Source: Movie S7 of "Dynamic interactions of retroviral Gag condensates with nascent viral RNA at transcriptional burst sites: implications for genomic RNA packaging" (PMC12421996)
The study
The authors use live-cell confocal imaging of quail fibroblasts (QT6) carrying a doxycycline-inducible, modified RSV provirus to study how Gag, the protein that packages the viral genome, relates in space and time to newly made unspliced viral RNA.

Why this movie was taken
Gag is scarce in the nucleus, so cells were also given a dominant-negative fragment of the nucleoporin Nup98 (NP98, its FG repeats), which blocks Gag nuclear export. Red: Gag-SNAPTag labelled with JF549. Green: unspliced viral RNA, tagged with MS2 stem-loops and bound by a YFP-MS2 coat protein, which also gives unbound background; the brightest green spot in a nucleus is taken as the viral transcription site. Blue: DRAQ5, nuclei. White: computed channel marking pixels with both red and green signal. Doxycycline for about 2 h before imaging; single plane through the nucleus, about 1 frame per s, about 5 min. Scale bar 1 µm.

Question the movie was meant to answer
When Gag export is blocked, how do nuclear Gag spots and the viral RNA transcription site behave relative to each other over time?

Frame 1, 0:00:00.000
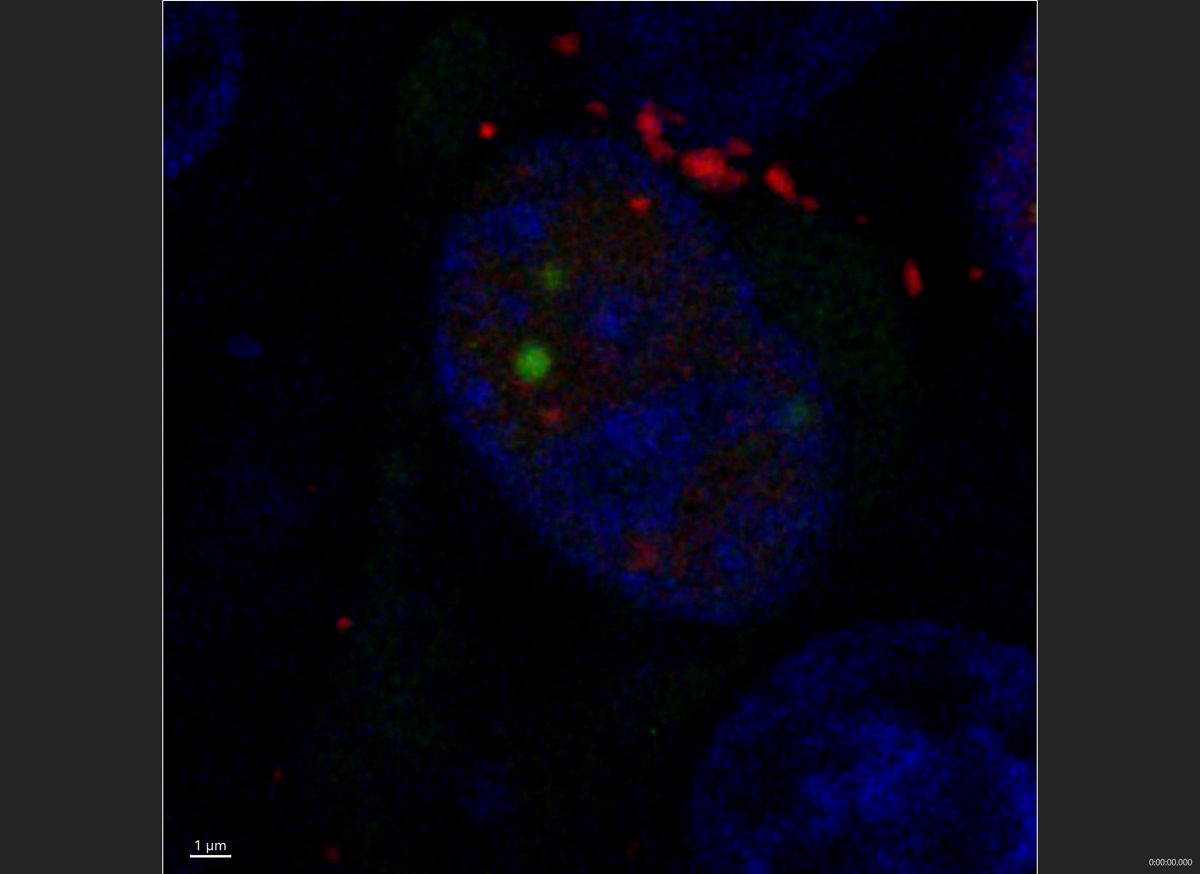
This quail fibroblast is transcribing an RSV provirus about two hours after induction. Unspliced RNA made at the integrated provirus serves either as the message for Gag, which is translated in the cytoplasm, or as the genome that Gag packages. From other work, RSV Gag enters the nucleus through importins and leaves through CRM1, so its nuclear pool is normally small and transient. The NP98 fragment blocks that exit, and the movie asks whether trapped Gag meets RNA where it is made.

The RNA is concentrated in one bright focus just under 1 µm across, the presumed transcription site, where many nascent transcripts probably sit together. A weaker focus about 2 µm away and a faint one near the opposite nuclear edge could be other proviruses or released RNA.

Gag is spread through the nucleoplasm, more so than in the surrounding cytoplasm, as expected if export is blocked, and appears richer where DRAQ5-stained chromatin is sparse. It also forms a few small nuclear foci, one roughly 1.4 µm from the transcription site. Large Gag clusters outside the nucleus probably represent assemblies or membrane-associated protein. No clear white overlap marks the main site yet, so Gag is nearby but not demonstrably bound.

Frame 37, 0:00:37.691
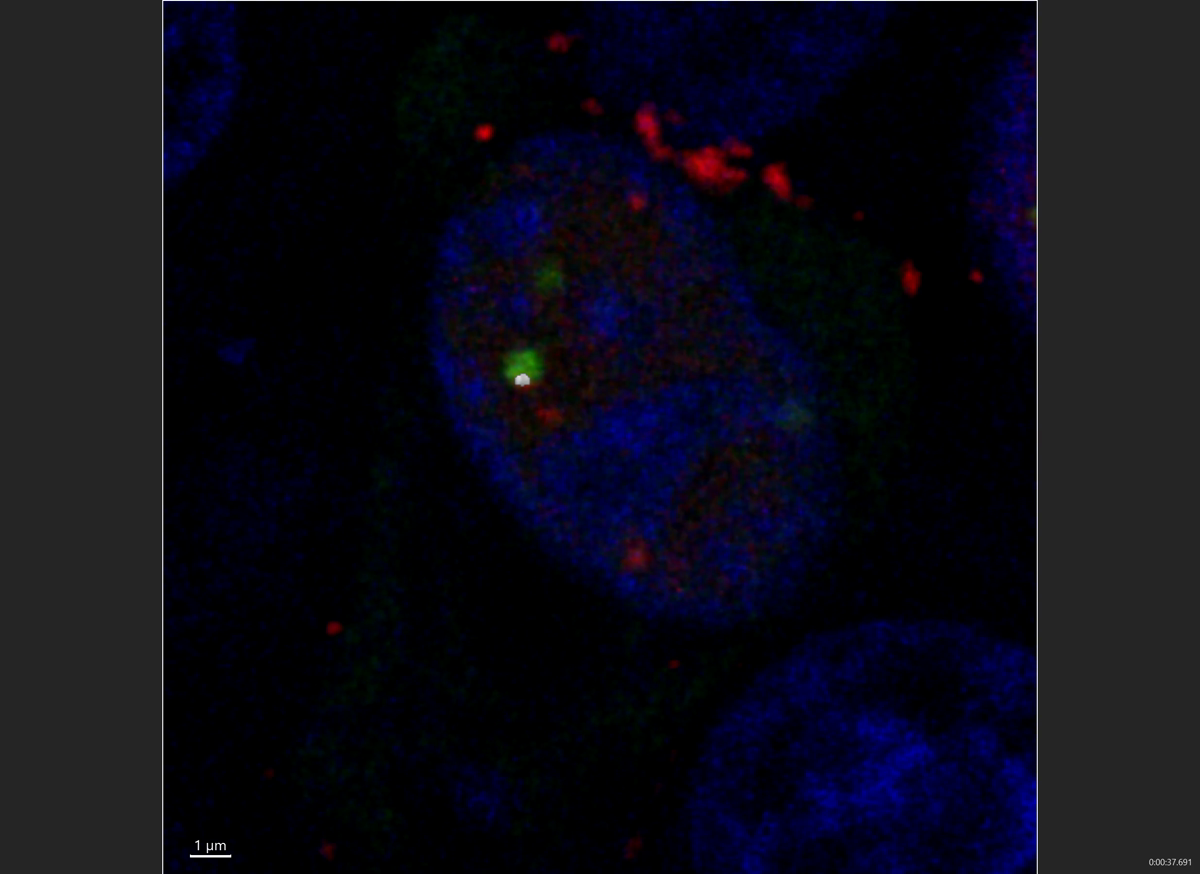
Gag touches the presumed transcription site briefly, is lost from view, and then comes back to stay. A compact Gag focus appears against one edge of the RNA at 0:02-0:05, with slivers of overlap and its centre about 0.6 µm from the RNA centre. The overlap ends by 0:06, and over the next few seconds this Gag fades to a haze. Overlap flickers at about 0:17-0:20 and is then present without a break from 0:22 to 0:37, as a patch 0.3-0.4 µm wide. The two centres are by then only about 0.35 µm apart, and Gag sits roughly 45° farther round the rim than at first.

The separate Gag focus about 1.4 µm from the site stays in place and in view while the contacting Gag fades, so it did not supply this contact, and a general loss of focus does not explain the gap. The first cluster probably moved out of the plane or loosened, then returned or was replaced; the frames cannot tell which. Gag may be binding unspliced RNA through its nucleocapsid domain, which is known to bind RNA, or be held by proteins at the active gene. Overlap in one optical plane cannot separate these from close proximity. The weaker RNA foci remain without overlap.

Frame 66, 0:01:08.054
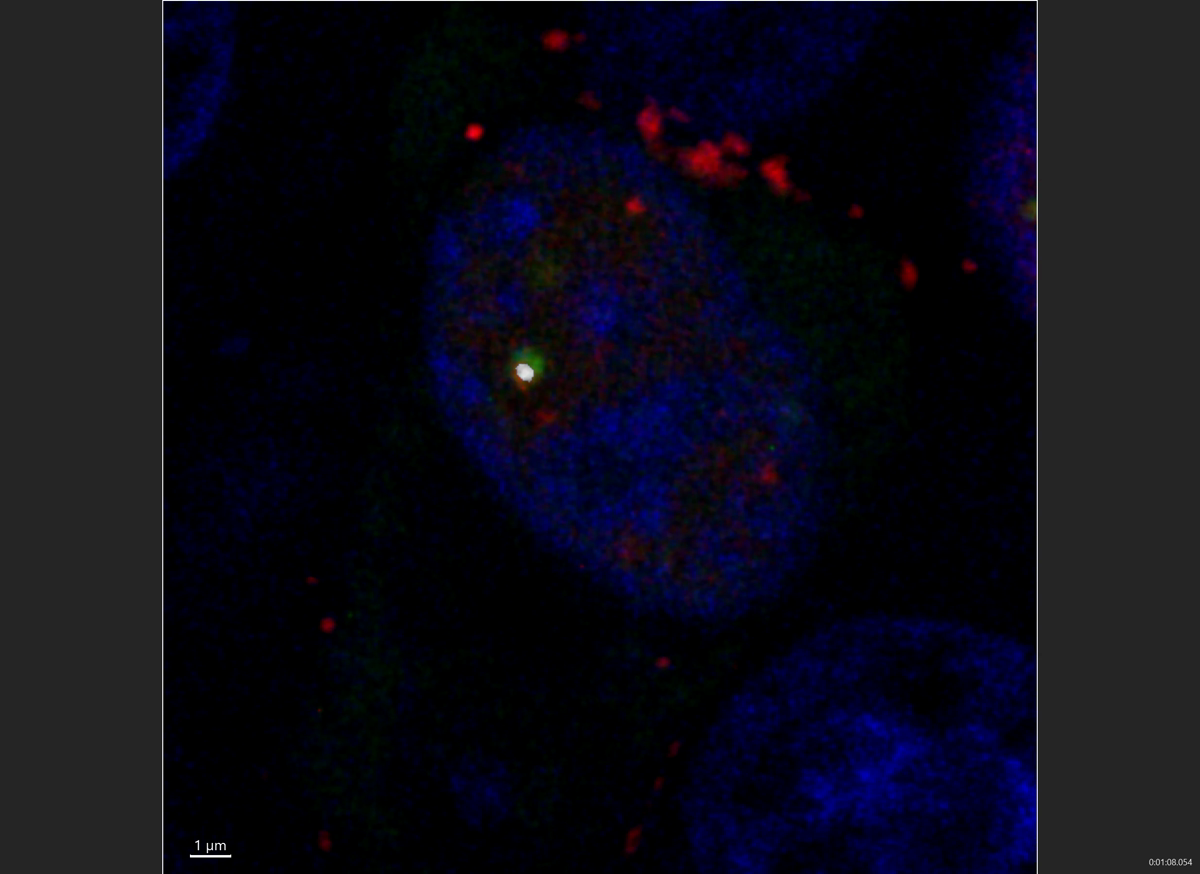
Gag stays docked at the presumed transcription site and moves deeper into it. Overlap with the unspliced RNA is present at each time sampled over these 30 s. The patch grows from about 0.3 to 0.4-0.5 µm, lies nearly centred on the RNA at about 62 s, and is back toward its original side by 68 s. Gag still fringes that outer edge, so it probably forms a small cluster that shifts against the RNA while remaining tethered. Continued contact through this shifting favours retention over a chance encounter, though it does not show direct binding.

The RNA focus looks somewhat smaller and dimmer. Transcript release is possible, but the weaker RNA foci also fluctuate, so focal drift or bleaching could explain this.

Elsewhere, a Gag focus appears by about 57 s in the far half of the nucleus while another nearby weakens. These could be assembling and dispersing or crossing the optical plane. The Gag focus 1.4 µm from the site remains separate, so proximity alone does not bring Gag onto the RNA.

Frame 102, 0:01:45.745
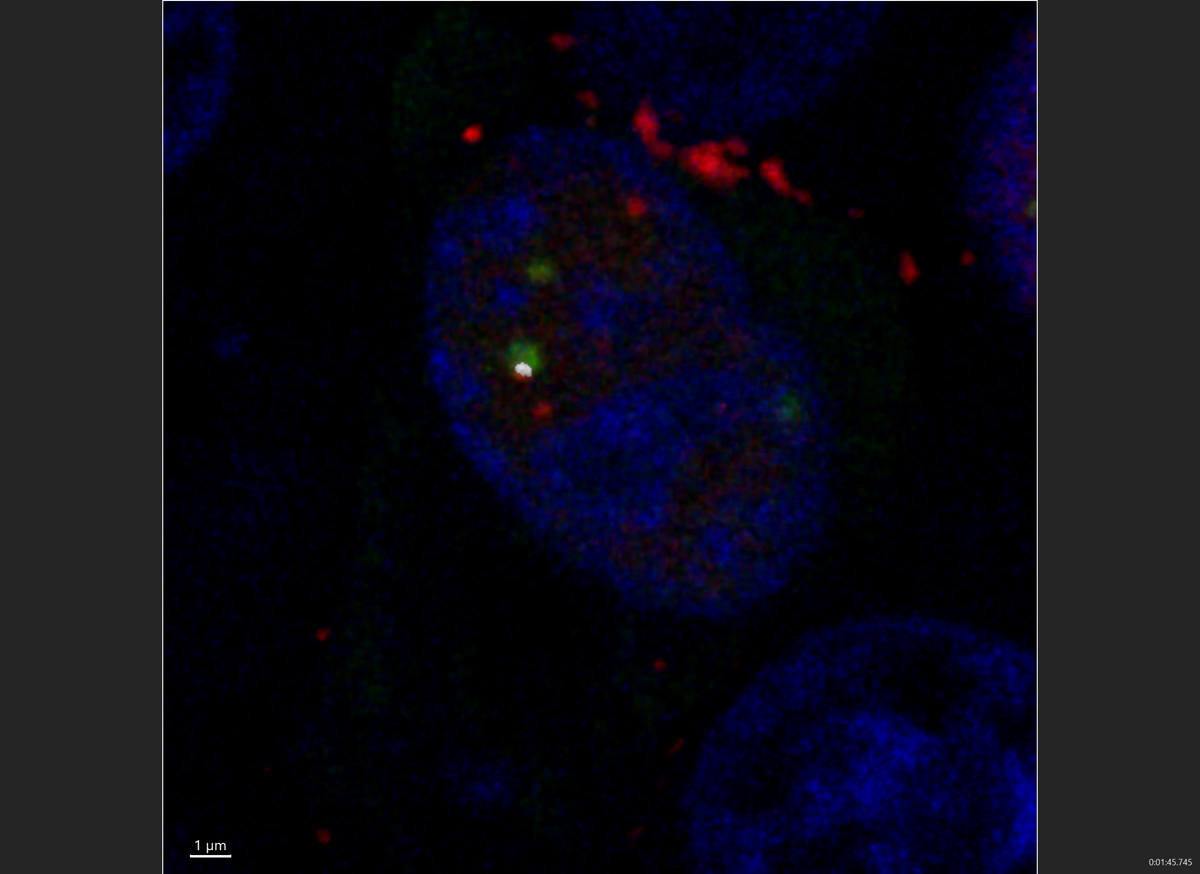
Gag stays held at the transcription site but returns to its edge. The overlap is near the centre of the RNA focus at about 74 s, then sits on the original side from about 80 s to the end, roughly 0.4 µm across. At about 87 s, Gag visibly protrudes beyond the RNA on that side. With contact now unbroken for about 80 s, a passing encounter is increasingly unlikely. A small Gag cluster is probably tethered to one part of the site, perhaps through nascent or just-released RNA, and moves in and out and a little way along the rim.

The RNA focus regains nearly its earlier brightness at about 97 s, so the earlier dimming was not lasting transcript loss. The two weaker RNA foci also end clearer, which suggests that focus contributes. The nearer one contains some Gag signal, but without thresholded overlap.

The Gag focus in the far half of the nucleus remains clear to about 90 s and is gone by 105 s, by dispersing or leaving the plane, while the one near the site persists separately. Nuclear Gag foci away from the site therefore differ in visible lifetime.

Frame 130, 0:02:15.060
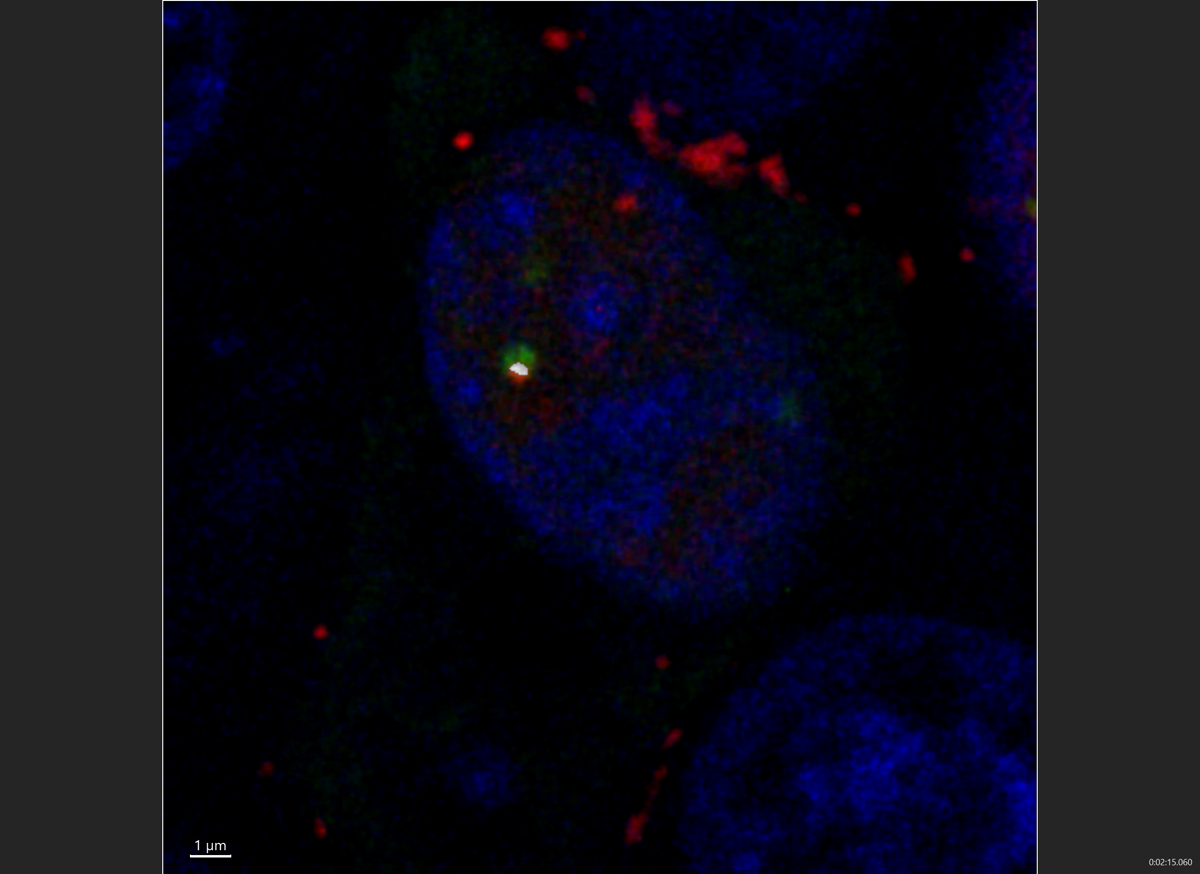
Gag remains held at the transcription site, with one momentary lapse, and makes a second shallow-to-deep excursion into the RNA. Until about 1:55 it sits on its usual side as a compact focus protruding beyond the RNA. At 1:52 the overlap all but vanishes as the centres separate to nearly 0.6 µm, and it is restored about a second later. The RNA is dimmer at that moment, so threshold or focus may exaggerate the gap, but Gag stays intact beside the site. From about 2:00 to 2:10 the overlap becomes rounder and fuller, about 0.45 µm across, while Gag shifts some 30° along the rim. By 2:15 it is back to a flattened patch at the edge, with Gag again fringing the outside. Gag probably moves in, out and along one side on a short tether, although small axial movements of two adjacent bodies would look similar. Contact has now lasted almost 2 minutes with only this second-long gap, comfortably longer than a chance encounter of diffusing molecules would be expected to last.

The Gag focus 1.4 µm away flickers and is diffuse at 2:15; it is not seen joining the site. The nearer weak RNA focus flickers too, and the two tend to brighten and dim together, so movement through the plane is the likelier cause. The main RNA focus remains, so transcript stays concentrated there alongside Gag.

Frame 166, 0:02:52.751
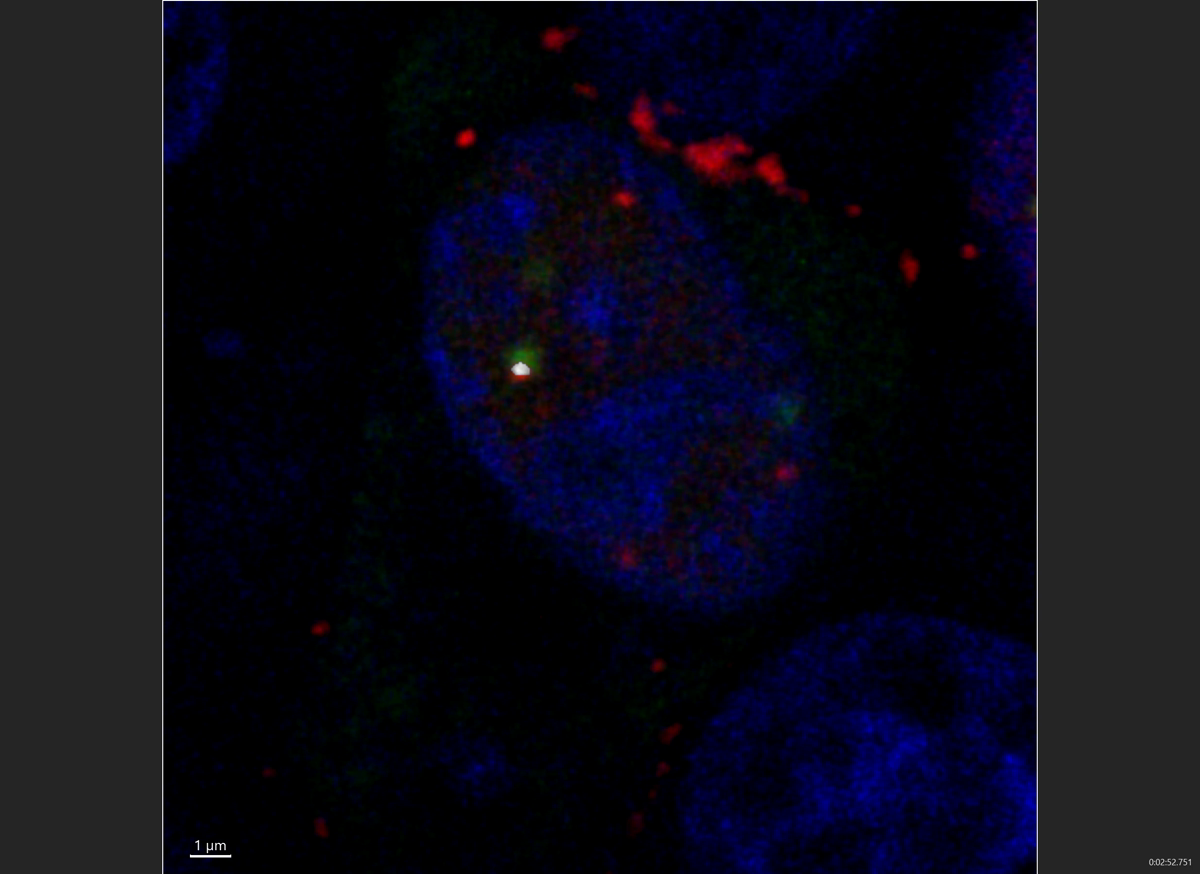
Gag stays associated with the transcription site and slides along its rim, while the depth of contact changes within seconds. From about 2:23 to 2:46 Gag lies some 40° round from its usual place on the RNA edge, then returns. The overlap is about 0.3 µm and marginal at 2:27, rounds up at 2:34, and thins to a sliver at 2:40 and again at 2:43, each time refilling within a second or two. At 2:40 Gag is a compact focus mostly just outside the RNA, and the centres are about 0.5 µm apart. A compact overlap follows from 2:46 to 2:52. Overlap never fails completely in this interval, and Gag does not leave the neighbourhood, which fits a flexible tether or repeated rebinding better than a rigid complex. The RNA also looks weaker at 2:40, so focus or threshold effects may exaggerate the thinning.

The Gag focus 1.4 µm away is compact again at 2:21 and comes and goes from second to second afterwards without approaching the site. Another Gag focus becomes visible in the far half by about 2:18 and persists about 1.4-1.5 µm from the weak RNA focus there without joining it. Gag's lasting contact therefore remains specific to the main site among the RNA foci in this plane.

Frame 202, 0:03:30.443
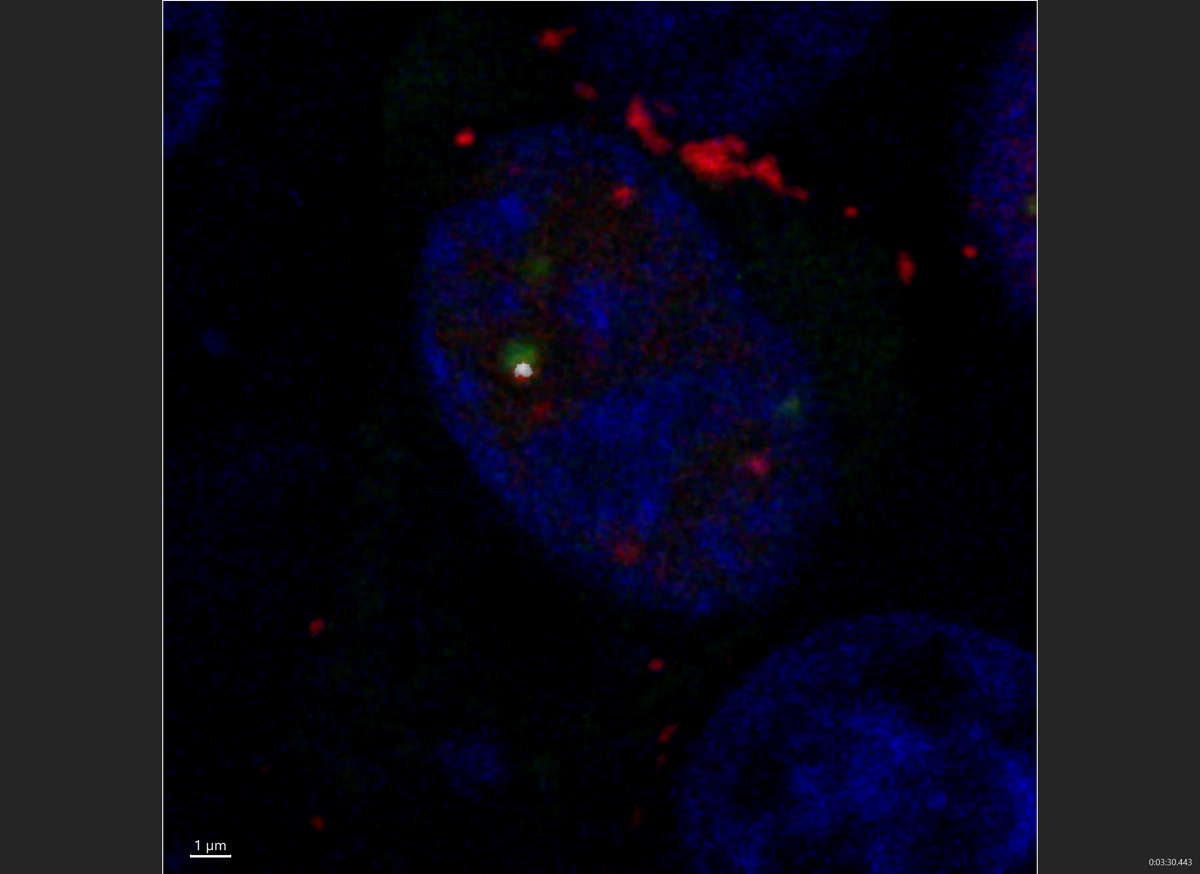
Gag repeatedly loses and regains its overlap with the transcription site, each time from the same edge. From 2:58 to 3:01 overlap is absent except for a small patch at 3:00, while Gag lies against the RNA edge, looser at 2:58 and 3:01. The RNA focus is still clear, so RNA dimming does not explain this gap. Overlap returns at 3:02, fails for about 3 s at 3:08-3:10, and shrinks to a speck for about a second at 3:19 and 3:26, with fuller patches of up to 0.4 µm between. At 3:19 Gag is a compact focus with its centre about 0.55 µm from that of the RNA, which then looks dim. Some lapses therefore look like loosening of Gag, others like an intact cluster shifting outward, although axial offsets remain possible. Recovery within seconds at the same edge favours a flexible tether or quick local rebinding over departure and fresh recruitment.

The Gag focus near the site flickers in and out of clarity without joining it. In the far half, a Gag focus seen at 2:59 moves about 0.6 µm inward by 3:30, with intermediate positions in between, so it is probably one mobile body. Neither weak RNA focus gains overlap.

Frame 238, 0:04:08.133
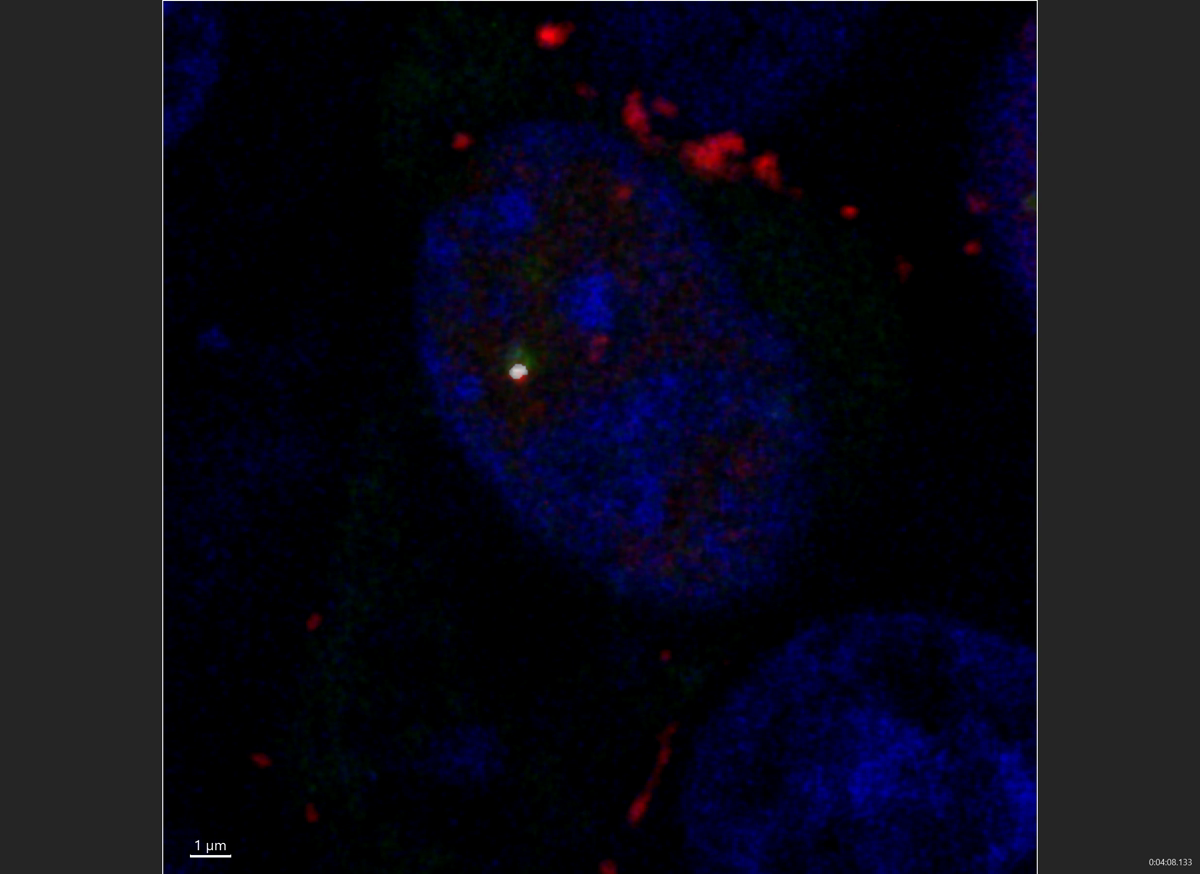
Gag pulls away from the transcription site as an intact body, then returns to the same edge. The overlap thins from about 3:39, is gone for a moment at 3:42, and recovers at 3:45-3:48. It then fails for most of about 6 s from 3:49, apart from a thin patch at 3:52, while Gag sits as a compact focus just outside the RNA. Their centres are 0.5-0.6 µm apart during this longer lapse, up from roughly 0.3 µm. Overlap is back at 3:57, and a patch of 0.3-0.4 µm lasts from about 4:00 to 4:08, thinning briefly at 4:05. Because Gag stays compact while the RNA remains visible, this loss looks like displacement rather than dispersal. A flexible tether, perhaps RNA extending from the gene, would allow this, as would an adjacent chromatin-held Gag cluster.

At 4:08 all RNA foci look weak, and the far-half Gag focus turns diffuse. A faint Gag focus about 2 µm from the site, beside dense chromatin, becomes clearer at the same time. Opposite changes in different foci point to a focal shift, so transcription need not have fallen. None of these Gag foci engages RNA.

